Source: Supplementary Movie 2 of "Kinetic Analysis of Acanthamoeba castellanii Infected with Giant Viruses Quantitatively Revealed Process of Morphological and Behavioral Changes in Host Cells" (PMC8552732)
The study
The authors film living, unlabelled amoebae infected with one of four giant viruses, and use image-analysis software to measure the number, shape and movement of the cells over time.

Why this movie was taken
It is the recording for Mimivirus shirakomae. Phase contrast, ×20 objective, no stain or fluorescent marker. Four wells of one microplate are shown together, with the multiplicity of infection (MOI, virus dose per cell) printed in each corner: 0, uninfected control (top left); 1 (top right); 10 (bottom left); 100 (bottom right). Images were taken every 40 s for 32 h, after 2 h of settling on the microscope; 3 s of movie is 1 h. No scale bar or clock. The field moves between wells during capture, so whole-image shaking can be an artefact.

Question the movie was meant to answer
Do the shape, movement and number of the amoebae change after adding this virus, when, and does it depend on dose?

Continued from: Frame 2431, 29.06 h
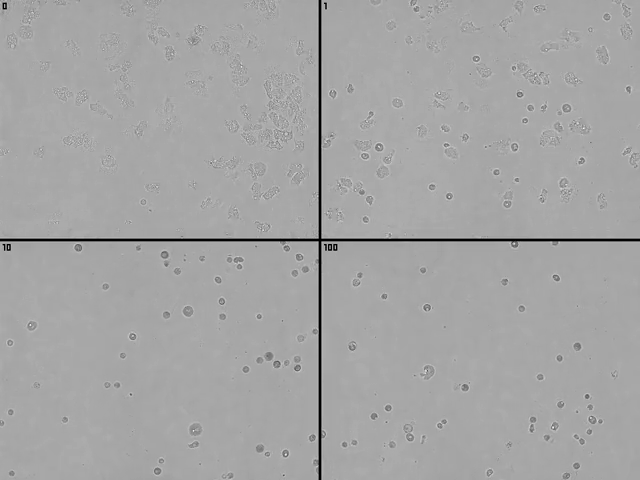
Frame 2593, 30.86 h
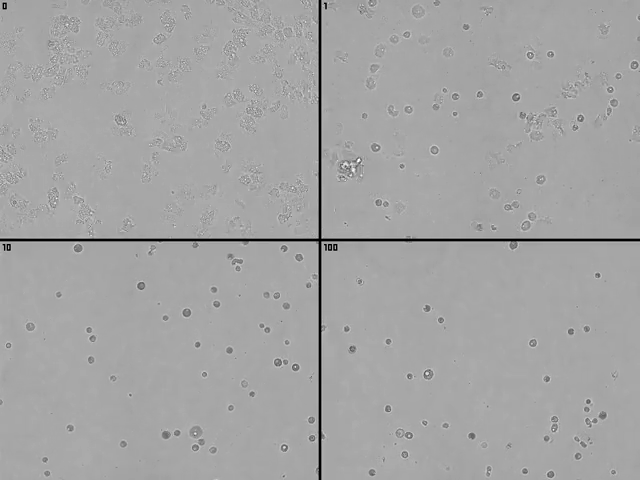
The remaining trophozoites at MOI 1 are being lost to rounding while those still able to crawl pile onto one another. Round, dense cells are now the majority there, with only scattered lobed amoebae left. Unlike the flat groups in the control, two gatherings become compact and refractile, as expected if cells stack. The first, at 29.36 h, is gone by 29.66 h, with separate ragged cells nearby, so it probably loosened, though drift is possible; a second gathers by 30.56 h and is compact by 30.86 h. Virus-altered adhesion could contribute, as some other giant viruses make hosts bunch, but chance contact or cells gathering on debris is not excluded.

At MOI 100, one large, ragged amoeba stays in place and becomes a smooth, vacuolated sphere by 30.56 h, probably a late loss of protrusion. Round bodies persist at MOI 10 and 100 in similar numbers, still without visible mass lysis. The uninfected field fills with motile, spread trophozoites, so the medium still supports crawling.

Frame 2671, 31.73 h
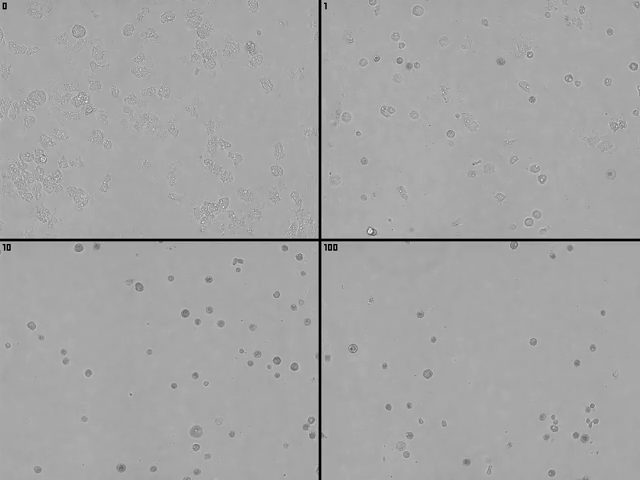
The virus-exposed trophozoites at MOI 1 can still undo their gatherings, so their clumping is reversible contact, not fusion or a terminal state. The compact, refractile pile flattens into a broad granular group within about 9 minutes, loosens into ragged single cells by 31.15 h and is gone by 31.29 h; the second group disperses too. The pile was therefore mostly living cells that could respread and crawl, which weakens my debris alternative. Nothing yet shows that virus causes it.

Nearby, one round cell barely moves while these amoebae leave, so crawling and collapsed cells still share the well, probably because infection is unsynchronised.

At MOI 10 and 100 the round bodies persist in similar numbers, and several large ones hold their places. Paling affects the control too, so it is probably focus, not lysis. The uninfected amoebae stay mostly spread and mobile. By nearly 32 h, this virus has stopped most crawling at MOI 10 and 100 without visible mass lysis; encystment remains unexcluded.

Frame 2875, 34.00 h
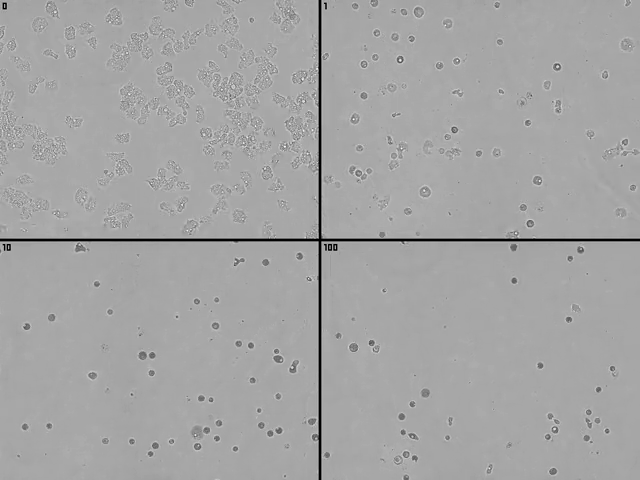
A few round amoebae at MOI 10 are now bursting, the first visible lysis of the recording. One dense sphere is replaced by a spreading faint smear between 31.89 and 31.95 h, another at 32.62 h and a large one at 33.67 h, each within about 3 minutes, leaving only scattered granules. Sudden release of cell contents after hours as a sphere fits the end of a mimivirus infection and fits cysts poorly; for this same virus, cells are reported to keep contractile vacuoles until just before they burst [PMC10100661]. Three bursts among about forty bodies is not mass lysis, and none was found at MOI 100. Released particles are too small to identify here.

Some of the last firmly held cells also lose their grip. The large cell that burst had been fixed until about 32.5 h and slid for over an hour beforehand; another at MOI 10 is fixed until about 33.2 h, and a large one at MOI 100 until about 33.5 h. Smaller round cells slide the same way throughout, while the largest pale cell at MOI 10 stays put, so slow flow is carrying cells that grip unequally. One fixed MOI 10 cell gains a refractile spot and becomes an irregular, two-part body, perhaps by blebbing or a neighbour sticking to it.

At MOI 1, round cells dominate, with few ragged ones left. The uninfected amoebae stay lobed and crowd densely, consistent with division and some migration. The recording ends with dose-accelerated arrest and the start of lysis; late infection fits best.

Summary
Acanthamoeba trophozoites crawl by coupling actin-driven protrusion to adhesion and contraction. From other work, mimiviruses are engulfed as if food, open inside the phagosome, and build a cytoplasmic factory that takes over the cell. From 2 to about 21 h, amoebae at every dose stayed lobed, vacuolated and motile, crowding and dispersing freely; any infection was probably in a visually silent phase. Cells still divided: clearly at MOI 1 near 8.1, 8.6 and 9.4 h, and at MOI 100 at 14.6 h and probably 12.8 h. Crawling then failed, first at MOI 100 from about 22 h, about an hour later at MOI 10, and gradually at MOI 1 from about 27 h. Rounding followed the slowing. Most round cells soon slid slowly together, so adhesion weakened as they rounded, although some stayed fixed for hours. From 31.9 h three round cells burst at MOI 10; no mass lysis followed. Uninfected amoebae stayed spread and ended densely crowded. Late infection best explains the arrest, but factories were not visible and encystment of some cells is not excluded.

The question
The movie answers this partly: clearly for shape and movement, weakly for number. Crawling was halfway through its fall at about 23.4 h at MOI 100, 24.6 h at MOI 10 and roughly 31 h at MOI 1, where it was incomplete. Dose therefore sets the timing, with only about an hour between the two higher doses, against about 6 h between MOI 10 and 1. At 16.10 h all wells hold spread cells; at 21.04 h the order is only hinted at; at 34.00 h the contrast with the control is plain. The control field rises from roughly 20 amoebae to over 100, while infected wells end far sparser, suggesting blocked growth. Migration, drift and one small field per dose prevent a firm count, and killing is shown for only three cells.

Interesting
First, amoebae can divide at MOI 100 more than 14 h in. A sphere split into two touching spheres that spread as daughters, so uptake is inefficient or infection does not block mitosis until late. I am confident of the division, not of the parent's infection; live nuclear labelling with a fluorescent virus would test it.

Second, MOI 1 starts to round about 4 to 5 h after the higher doses and does so gradually. In the prototype mimivirus, MOI 1 lagged MOI 10 by about 3 h [PMC11285858], so particle number may set the pace; later uptake or spread from early-lysing cells could stretch the lag. Washing virus away after a short exposure and staining factories over time would separate these.

Third, host collapse and virus release are separated by many hours. Cells stopped, rounded and loosened from about 22 to 25 h, yet the first bursts seen came near 32 h. With the prototype virus lysis begins at about 20 to 22 h and is half complete at 30 to 37 h [PMC11285858], so this recording probably ends early in the lytic phase. Membrane-integrity dye, cellulose staining and released-virus titres, followed past 34 h, would confirm it.

